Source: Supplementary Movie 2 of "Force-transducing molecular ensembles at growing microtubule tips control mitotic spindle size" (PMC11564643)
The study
The authors use purified proteins, optical traps, simulations and dividing human cells to study how the motor HSET (a kinesin-14 that walks towards microtubule minus ends), the protein EB3 (which recognises growing microtubule tips) and microtubule growth contribute to forces in the mitotic spindle.

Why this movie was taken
It is a check on how EB3 and HSET behave when both are present with microtubules, before force measurements. There are no cells. Tubulin is from pig brain; the paper's purified proteins are mGFP-EB3 and mCherry-HSET, and its tubulin is partly labelled with Alexa 647. The exact conditions for this movie are not given; in the paper's similar surface assays, microtubules grow from stabilised seeds fixed to a coverslip and are imaged at 1 frame per second. The movie is a single colour-merged panel (green, magenta, white where signals overlap). The colour key is not stated, so which colour shows which protein is unsure. The printed clock (min:s) runs from 00:00 to 01:05. Scale bar 5 µm.

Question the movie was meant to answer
Where on the microtubules are EB3 and HSET found when both are present, and do their positions change over time?

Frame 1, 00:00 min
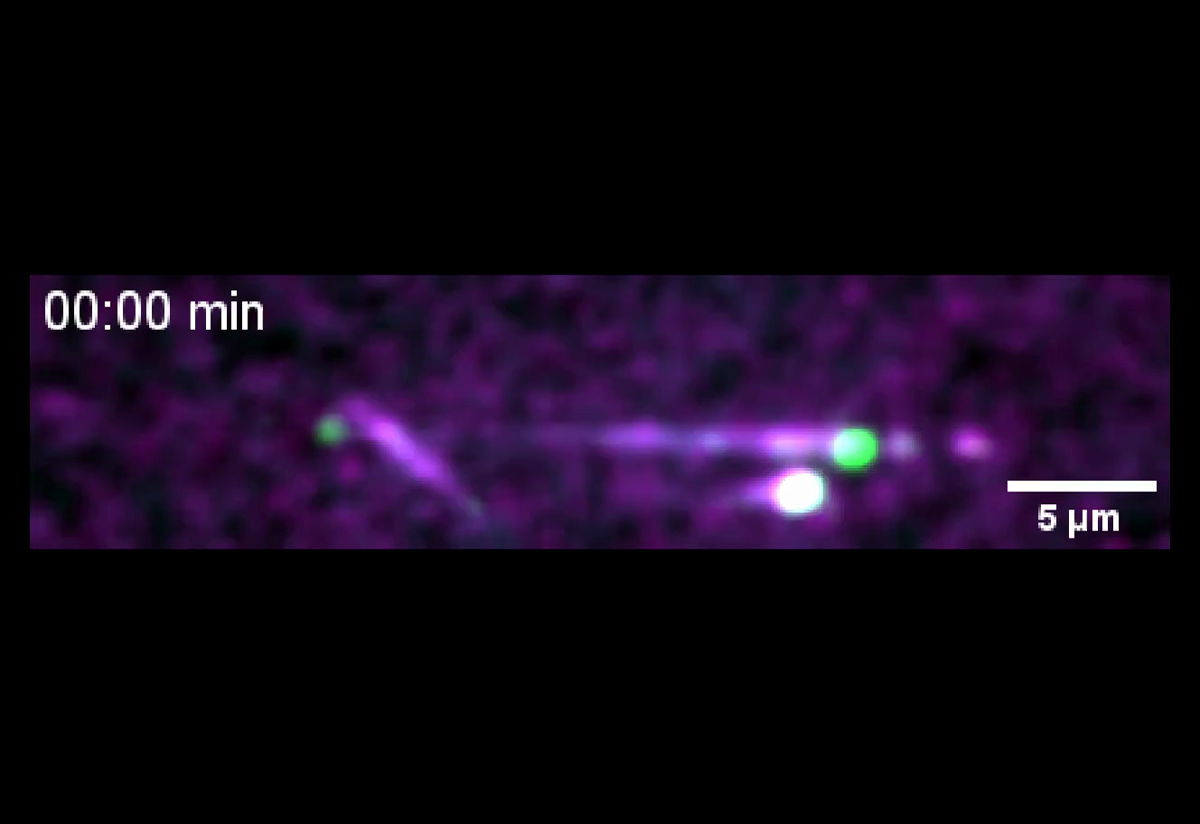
This is a minimal, cell-free version of part of the spindle: purified microtubules, a motor and a tip-binding protein. Tubulin adds mainly at the plus end, where EB3 normally recognises the young lattice behind the growing tip and forms a comet that fades as the lattice matures. HSET binds along microtubules through its motor domains, and its tail can bind a second microtubule. Teams or clusters of HSET move toward the minus end, while some kinesin-14s are carried at plus ends by EB proteins. The movie asks whether EB3 and HSET occupy separate zones or share sites, and whether these change.

At the start, the two proteins are unevenly distributed. One label coats stretches of a short oblique microtubule and a long one, probably HSET on the lattice, although some of this contrast may come from the labelled tubulin itself. The other is concentrated in a compact spot just past the oblique microtubule's upper end, in line with the long microtubule, and in a larger, brighter spot near the long one's other end. That pattern would suit EB3, but the key is unstated. Weaker signals continue beyond the larger spot, including an HSET-like body, so it may not mark a tip. Both labels coincide in an intense body nearby, perhaps a mixed cluster or aggregate. Growth and polarity cannot be read from one frame.

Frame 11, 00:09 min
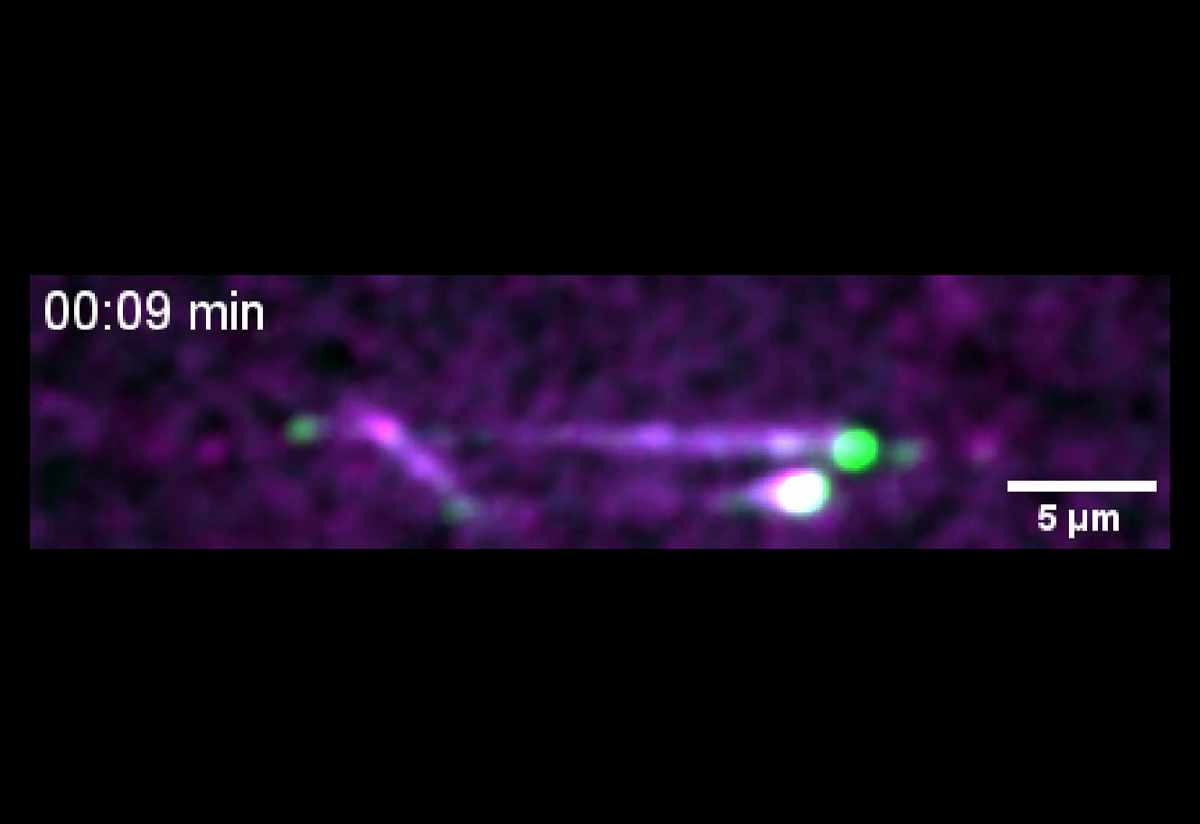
One microtubule appears to be growing at its outer end. The compact spot in line with the long microtubule, probably EB3, moves outward about 1 µm in 9 s, roughly 0.1 µm/s, within the usual range for plus-end growth with EB3 present. It would advance as new tubulin recruits EB3 at the tip and older lattice releases it behind, so this spot probably marks the long filament's plus end.

By 3 s a second EB3-like spot is clear at the lower end of the oblique microtubule. It behaves differently: between 3 and 8 s it creeps about 0.6 µm inward, away from that end, and dims. A comet on a growing tip would go the other way, so this could be EB3 drawn along the lattice, by HSET or by diffusion. The largest spot on the long filament stays put, which suits a stuck cluster better than a growing tip.

The presumed HSET label still coats the lattice. Its brighter focus on the oblique microtubule lies near where the two filaments seem to cross, possibly a crosslink, though simple overlap could also explain it.

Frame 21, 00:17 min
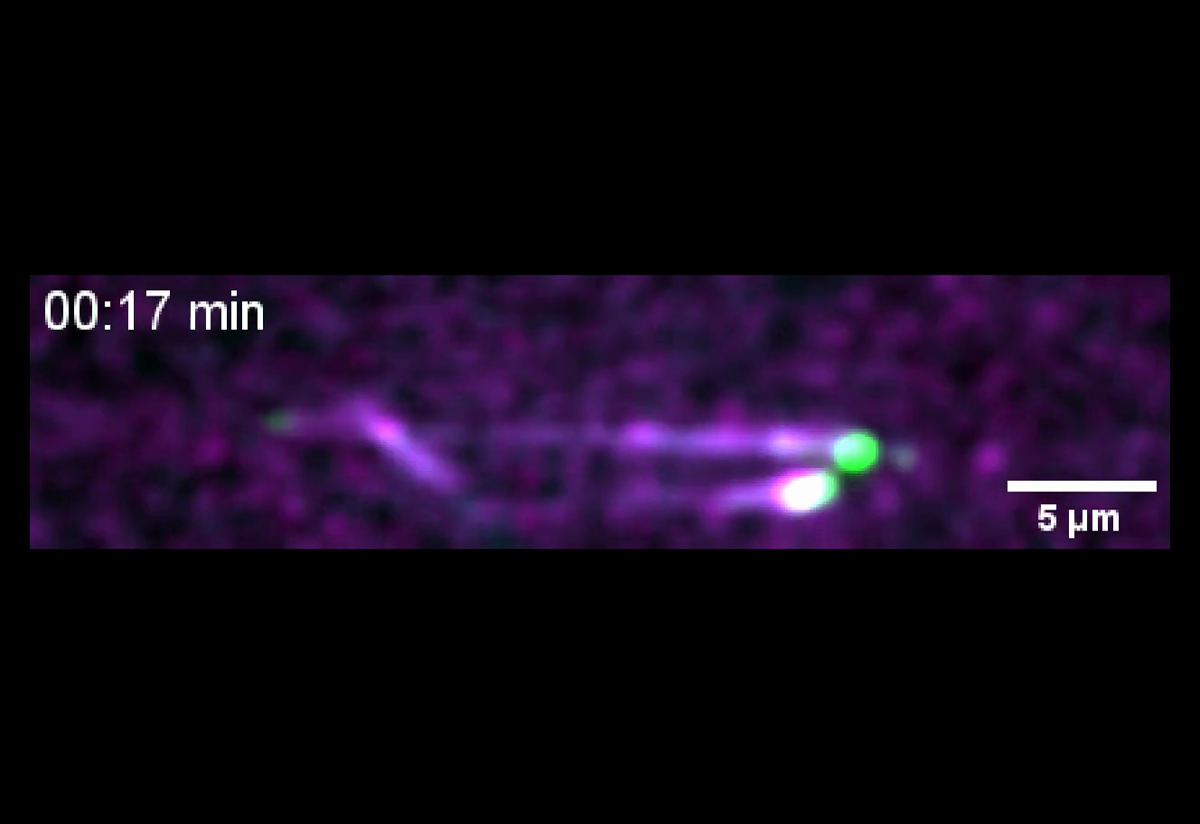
The long microtubule's outer end keeps growing: its presumed EB3 spot advances about another 0.7 µm in 8 s, slightly unevenly but near the earlier rate of 0.1 µm/s. It stays compact while moving, as expected if EB3 keeps exchanging onto young lattice rather than riding as a fixed clump. A faint trace of the other label, probably HSET, now joins the spot to the oblique microtubule, so the motor seems to occupy lattice behind the tip and leave the outermost zone mainly to EB3.

At the lower end of the oblique microtubule, EB3 signal fluctuates, then is almost gone at 17 s. Tip growth there may have paused, or EB3 may simply have unbound; shrinkage is not clear.

The brightest HSET foci on the long filament hold position, but the weaker fluctuations between them drift on average at about 0.2 µm/s away from the growing tip. That would be minus-end-directed movement of small amounts of HSET, although no single focus can be followed yet. The mixed body stays in place with an HSET-labelled tail, which suggests it sits on another microtubule, and an EB3-rich lobe begins to bulge from its far side.

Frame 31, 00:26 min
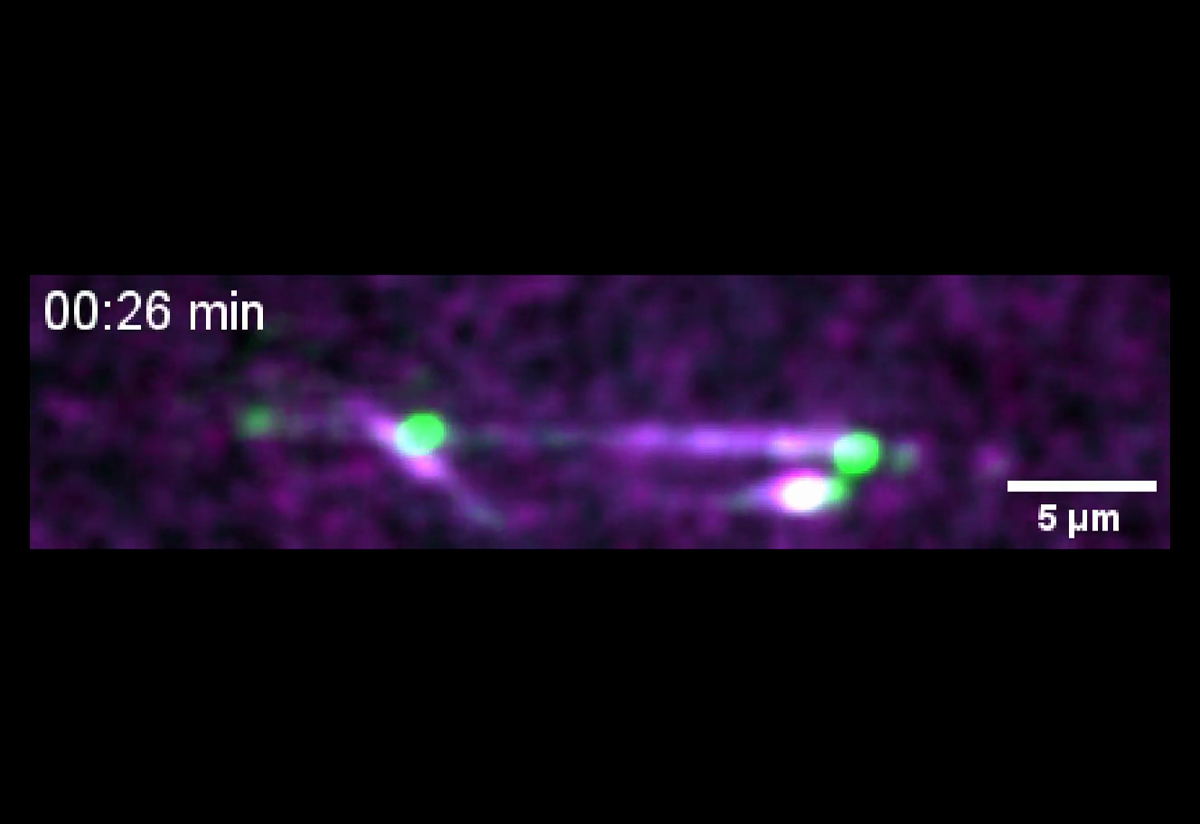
EB3 and HSET now move together along the long microtubule. On its label-rich lattice, a weak focus carrying both labels appears at 22 s and by 26 s has travelled about 1 µm away from the filament's growing tip, close to 0.25 µm/s. If that tip is the plus end, this is the minus-end-directed co-transport expected when HSET carries EB3.

A much brighter cluster, presumably rich in EB3, lands near where the oblique and long microtubules seem to cross. It appears abruptly at 22 s, already bright and with no visible approach along a lattice, so it probably arrived from solution rather than building up as a comet. It then shifts nearly 1 µm by 26 s, mostly after 23 s, in the same direction as the weak focus. So short a run could still be diffusion. Its initial overlap with HSET matches what the oblique lattice already showed there and fades as it moves, so HSET inside it is unproven.

The growing tip advances at about 0.1 µm/s while its EB3 signal dims and recovers. Weak mixed signal returns near the oblique microtubule's lower end, which makes a lasting loss there less likely.

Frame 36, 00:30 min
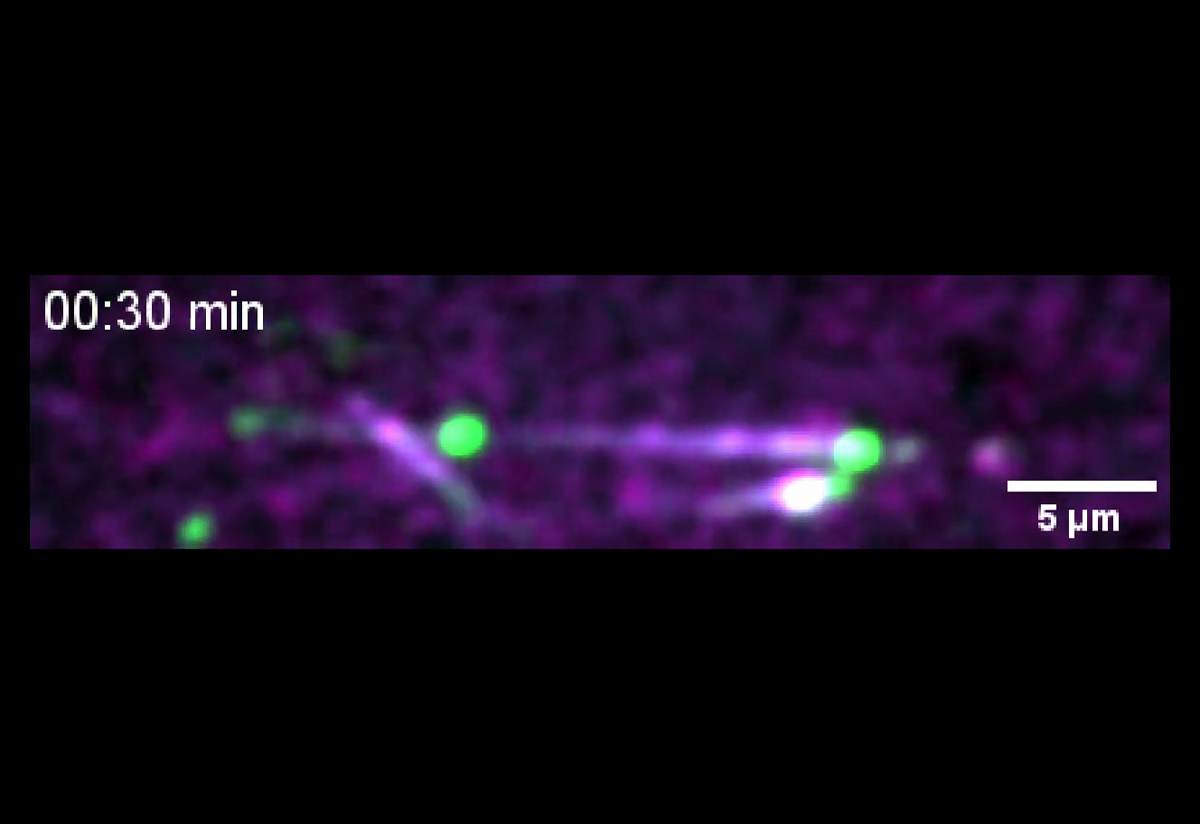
The presumed EB3-rich cluster keeps travelling along the long microtubule, away from its growing tip. It covers another 1.4 µm in 4 s, hesitating until 27 s and then advancing each second without reversing. With the earlier shift, this makes unbiased diffusion less likely. Further along the same filament, the weak focus carrying both labels moves another 0.6 µm or so in the same direction, so two separate bodies share one heading. That supports minus-end transport by HSET, although the cluster's 0.3-0.5 µm/s steps are faster than the 0.15 µm/s reported for HSET-tubulin clusters in vitro (PMC6037785). The cluster's overlap with HSET is lost as it clears the oblique microtubule, so most of that overlap probably came from HSET on the lattice there.

A second, smaller cluster appears off any visible filament from 28 s and drifts quickly, supporting arrival of such bodies from solution.

The tip grows about 0.3 µm, still led by weak EB3. HSET on the oblique lattice redistributes, so its focus near the crossing was not a lasting crosslink. Faint signal intermittently linking its lower end to the mixed body hints that another microtubule's tip lies there.

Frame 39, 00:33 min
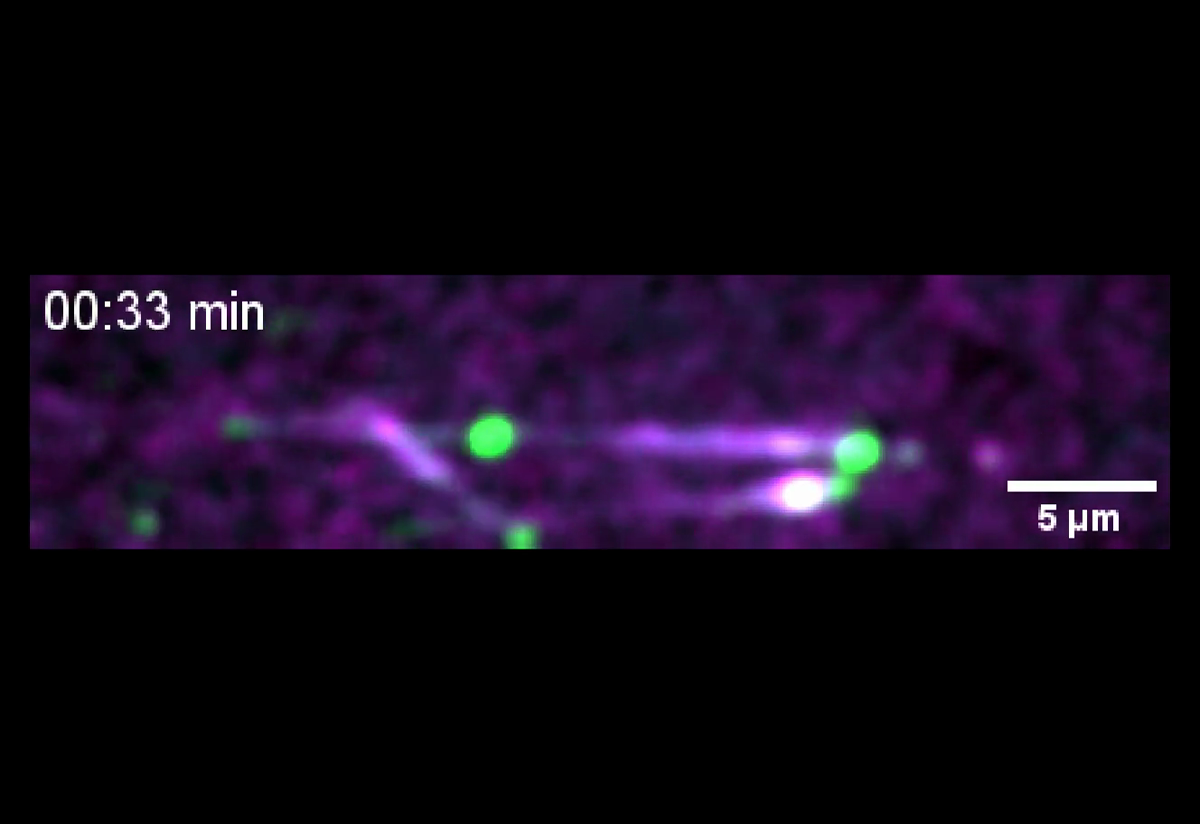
The weak focus carrying both EB3 and HSET reaches the densest HSET zone on the long microtubule and merges into it by 33 s. Over about 10 s it moved some 2.3 µm at 0.22 µm/s, both labels together, always away from the growing tip. This is the clearest sign so far that HSET and EB3 travel as one body, and that the HSET-dense zone is where such bodies collect.

The bright EB3-rich cluster follows the same filament in the same direction, another 1.0 µm in 3 s, with each one-second step slightly longer than the last. Drag by flow along the filament is not excluded, although the small unattached cluster drifts the opposite way, in uneven jumps, which argues against one uniform flow. Little HSET is resolved in the bright cluster.

At 32 s another compact EB3-like body appears at the far end of the oblique microtubule's faint lower extension. By 33 s it lies about 0.4 µm inward. Its sudden arrival suggests capture from solution or from outside the field rather than a growing comet, but one step cannot establish transport.

The tip grows about 0.4 µm, with HSET remaining mainly on lattice behind it.

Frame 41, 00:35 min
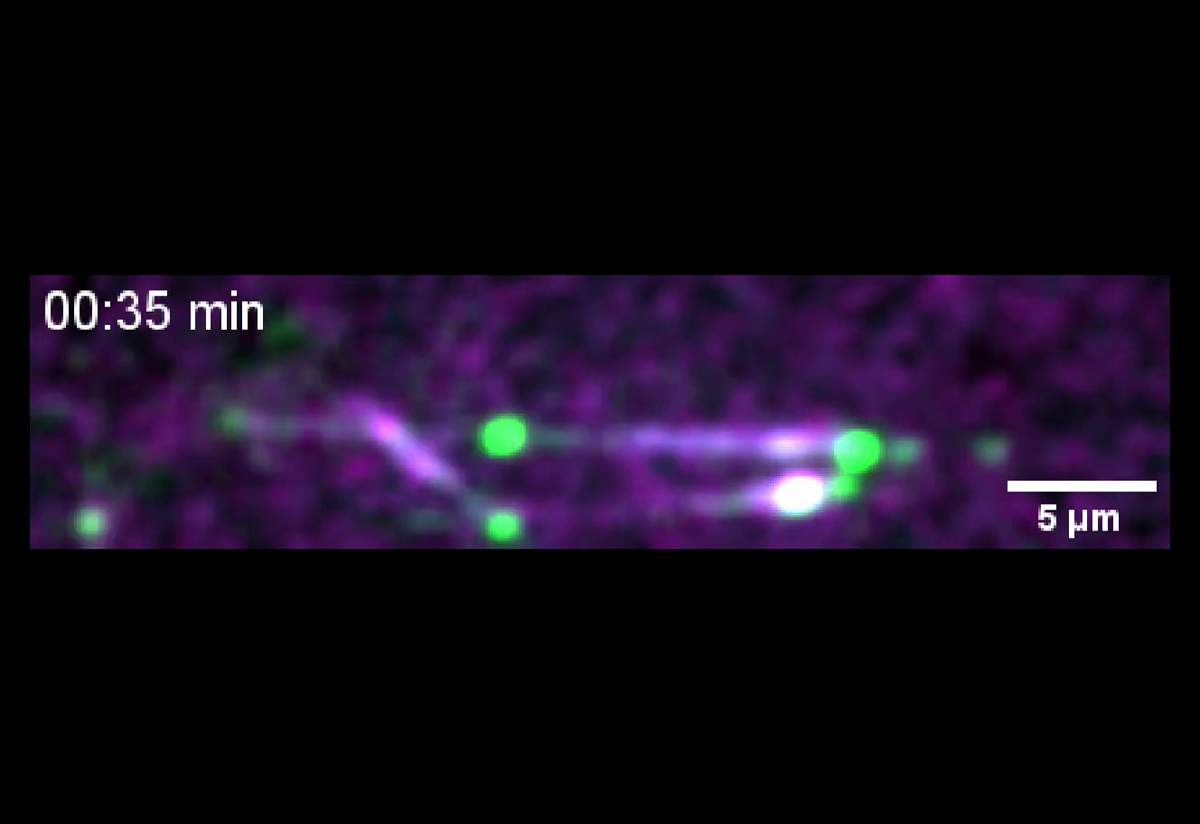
Two presumed EB3-rich clusters now travel on different microtubules, each away from an end that has shown growth. The body on the oblique microtubule's lower extension moves another 0.8 µm or so inward in 2 s, turning last note's single step into a directed run. If both growing ends are plus ends, both runs are minus-end-directed, as HSET transport would predict. Their different headings also make one shared flow a poor explanation.

The large cluster continues along the long filament but slows to about 0.2 µm/s, closer to usual HSET cluster speeds. HSET is still not resolved in either cluster, so the motor's identity is inferred.

The small unattached cluster now brightens and moves steadily at about 0.9 µm/s in a straight line, unlike the uneven, dimming drift I described. It could be following an unseen filament or local flow.

At the left tip, EB3 spreads and then compacts, with little net growth. HSET still coats the lattice behind it.

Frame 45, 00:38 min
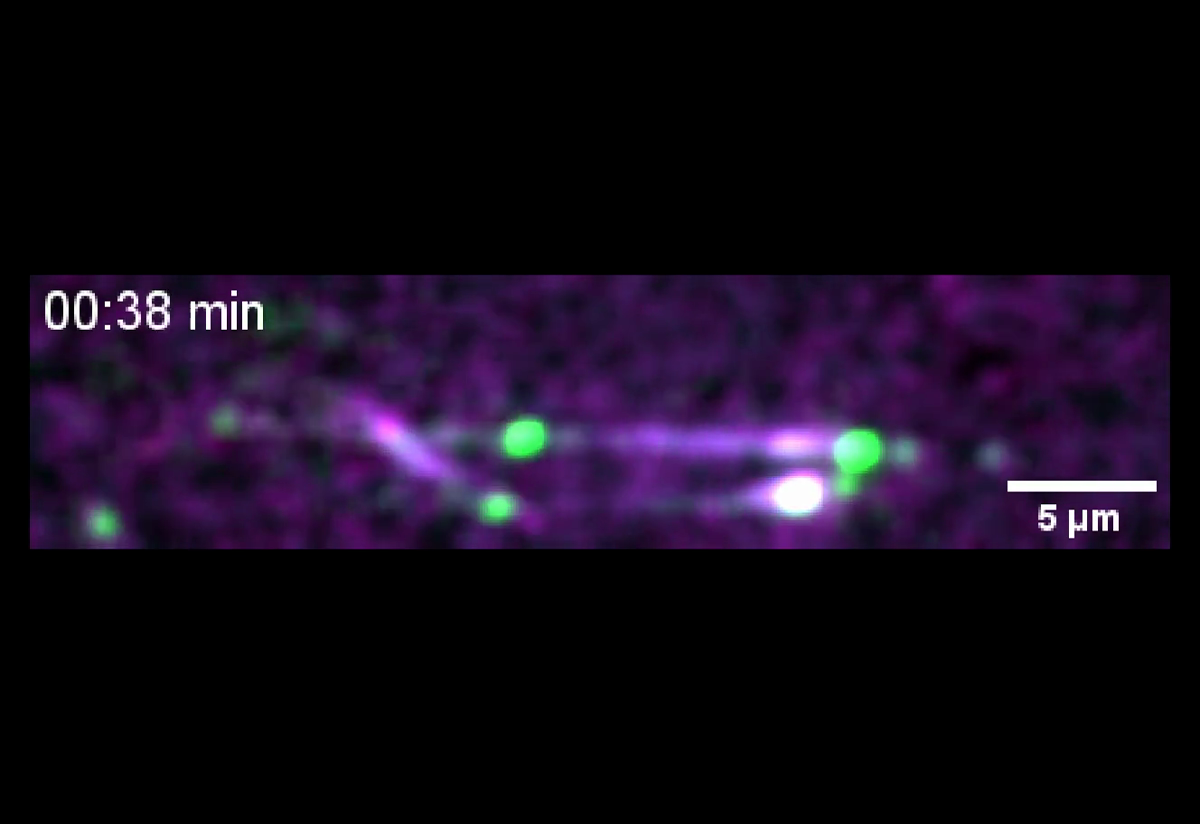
The large EB3-rich cluster now shows a weak HSET signal of its own. It covers about 0.7 µm along nearly bare lattice in 3 s (just over 0.2 µm/s), and from 37 s the HSET label at its centre exceeds that of the lattice on either side and moves with it. Spill-over from so bright an EB3 signal is possible, but this is the first direct hint that the motor is on board.

The smaller cluster shifts about 0.7 µm, but only a little over half of that is along the oblique microtubule's lower extension. The rest is sideways, because the extension itself swings toward the long microtubule. Its own transport is therefore slowing to about 0.15 µm/s as it nears the HSET-coated stretch. The densest HSET zone on the long filament has been brighter since 34 s, after the two-label focus merged with it, consistent with delivery.

The small unattached cluster reverses after 36 s and heads back the other way, so its earlier steady movement was probably not transport along a filament or a constant flow. Diffusion near the surface or a loose attachment fits better.

The growing tip gains about 0.3 µm while its EB3 dims, brightens at 37 s and dims again, consistent with slow growth and rapid EB3 exchange.

